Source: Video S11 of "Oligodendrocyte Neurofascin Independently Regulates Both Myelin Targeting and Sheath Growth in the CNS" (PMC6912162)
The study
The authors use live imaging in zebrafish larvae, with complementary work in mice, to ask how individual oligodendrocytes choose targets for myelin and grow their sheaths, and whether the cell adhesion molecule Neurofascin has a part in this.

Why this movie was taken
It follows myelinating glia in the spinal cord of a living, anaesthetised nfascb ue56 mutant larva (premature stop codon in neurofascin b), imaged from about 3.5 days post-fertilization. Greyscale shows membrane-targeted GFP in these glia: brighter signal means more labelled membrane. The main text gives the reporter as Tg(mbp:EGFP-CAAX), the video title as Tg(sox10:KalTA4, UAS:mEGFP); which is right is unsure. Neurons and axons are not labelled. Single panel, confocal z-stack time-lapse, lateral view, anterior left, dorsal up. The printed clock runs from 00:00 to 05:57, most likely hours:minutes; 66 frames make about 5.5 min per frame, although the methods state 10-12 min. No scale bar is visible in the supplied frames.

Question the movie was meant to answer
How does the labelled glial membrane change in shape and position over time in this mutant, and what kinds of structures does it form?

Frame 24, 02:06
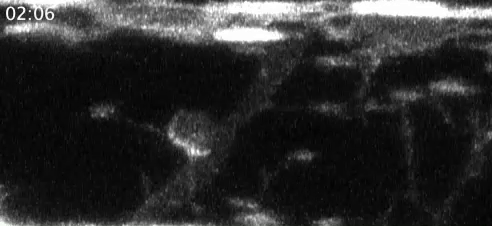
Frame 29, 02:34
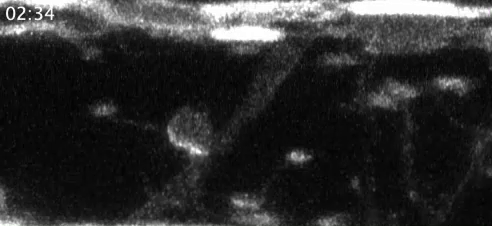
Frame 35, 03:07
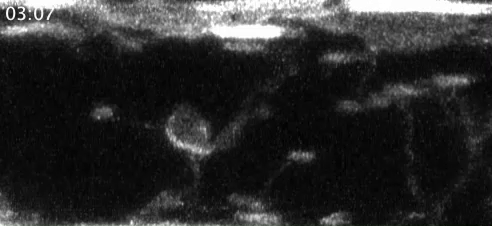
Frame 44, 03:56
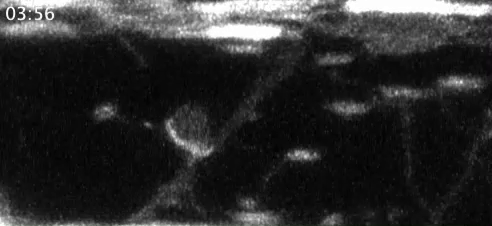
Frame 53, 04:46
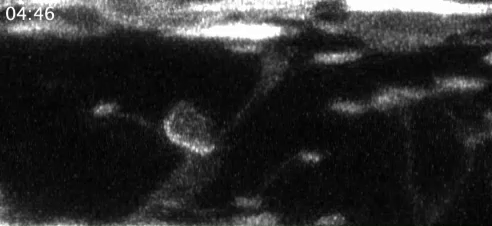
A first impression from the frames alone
Stable one-sided cup with a thin, changeable opposite cover. Seen: the anterior-ventral rim stays bright for almost four hours, while the posterior rim appears, fades and never closes into a lasting ring. Established: sheaths grow both along and around an axon, and nfascb mutants are reported to keep wrapped neuronal cell bodies. Inference: wrapping may stall because adhesion is confined to one face, because the curvature is too low for the edge to close, or because the membrane there is folded. The persistence without completion is unexplained.

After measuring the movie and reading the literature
Half-built myelin cup slowly extends around a cell
In one cell of one fish larva lacking Neurofascin B, myelin-forming membrane covers a round body with a bright cup on one side that lasts for hours and slowly lengthens, while a second rim opposite appears for about an hour and fades.

What cannot be tested comes first. The files are flat projections with one label, so neither the cell's identity, nor its full three-dimensional cover, nor the number of membrane layers can be established. What follows concerns one body in one mutant movie, with three bodies from other movies for comparison.

The paper already says what the scene is: glial membrane wrongly covering a cell body, and it prints this cell's open crescent as Fig. 6L'. The one-sided cup is real. In all eight time blocks from frame 19, the anterior-ventral edge is two to three and a half times brighter than the face, and the dorsoposterior edge has no rim. The face is itself labelled, and it filled in during the first 40 minutes or so, before the bright rim formed. That order fits the paper's sheet-like protrusion. A posterior rim appears once, around frames 30-36, and is gone by about frame 43. It could be an edge that withdrew or a process passing by.

The idea that wrapping stalled is not well supported. My first growth measure was inflated, because the body itself shifts about nine pixels. After re-centring, the bright arc still grows by about 40 degrees, from 150 to 190 at one threshold and 135 to 175 at another. Growth is slow and uneven, ridge length alone is not significant when thinned, and a near-stall remains possible. The same kind of outline measure reads 86-100% on a closed ring, so completion would have been noticed.

Other nfascb-disrupted movies are mixed. A half-shell in S10 is present in 72 of 72 frames, with its open side dark in 68 of 72; S4 widens and stays open. S3 closes, S10 also contains rings, and most covers in the paper's 5-day image look closed. Three of four bodies examined stayed open to the end, but these were not chosen at random. In one control, S5, a curved contact withdraws, so there is no wrapped control body with which to ask whether Neurofascin loss causes openness.

Why one side is brighter is untested: edge-on viewing, folding and added layers all remain. Stacked membrane in one stretch of another mutant cell is compatible, no more. Related mutants wrap cell bodies too. The new part is small: a time course of incomplete cover that the paper shows but, in what I read, does not measure. Counting open and closed covers over time in the original stacks is the next step.

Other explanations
1. Even, complete shell made to look one-sided by projection. For: the whole disc glows. Against: the ring in S3 has a bright limb all round, and this body's dorsoposterior edge has none in 8 of 8 blocks. Tilt or depth blur may still contribute. About 0.2.

2. The body is a labelled glial soma with a sheath beside it. For: dim filled disc, no nuclear label. Against: the site is nearly dark at frame 1 and fills within about 40 min; the rim follows the outline; the authors call it a cell body being myelinated. About 0.07.

3. True arrest, from adhesion on one face or low curvature. For: the S10 half-shell is open in 68 of 72 frames; growth here is only about 40 degrees. Against: the arc grows at the two stricter thresholds; S3 closes around a body of similar pixel size; most covers in Fig. 1D' at 5 dpf look closed. Mechanism untested. About 0.25 for arrest in this movie.

4. Posterior rim as a passing process or focus change. For: brief, patchy, beside the arm, seen once. Against focus alone: ventral rim steady at 162-177 over those frames. A passing process and a retracting sheet edge cannot be separated.

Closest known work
Nearest: PMC6912162 (source, opened): same cell and crescent in Fig. 6L'. Left as new: only the time course of an incomplete cover, meaning slow arc growth, the one-hour opposite rim, and the S10 half-shell lasting nearly 12 h.

PMC6805957 (opened, passages): cntn1b, caspr and nfascb mutants wrap neuronal cell bodies in one or more layers; time-lapse shows retraction in wild type and in cntn1b and caspr mutants. Same kind; no lasting half-cover in the passages read.

PMC5912901 (opened, passages): kif1bp mutants, oligodendrocyte membrane around neuronal cell bodies, time-lapse and later fate. Same kind, other cause; no partial-cover kinetics in the passages read.

PMC10198724 (not opened, search entry only): repeated ensheathment of axons; a lead for the transient rim.

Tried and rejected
Fixed-centre tip tracking: rejected as main evidence because the body moves about 9 px. Per-frame circle fitting failed in frames 1-5. Skeleton length joins the posterior rim at the lowest threshold and is not significant when thinned. The first landmark drift test was mostly empty; the later bead measurement replaces it. One script failed and was rerun. The S4 measure used a fixed centre and may include the stalk. Four searches found no report of lasting open covers, weak evidence of absence.

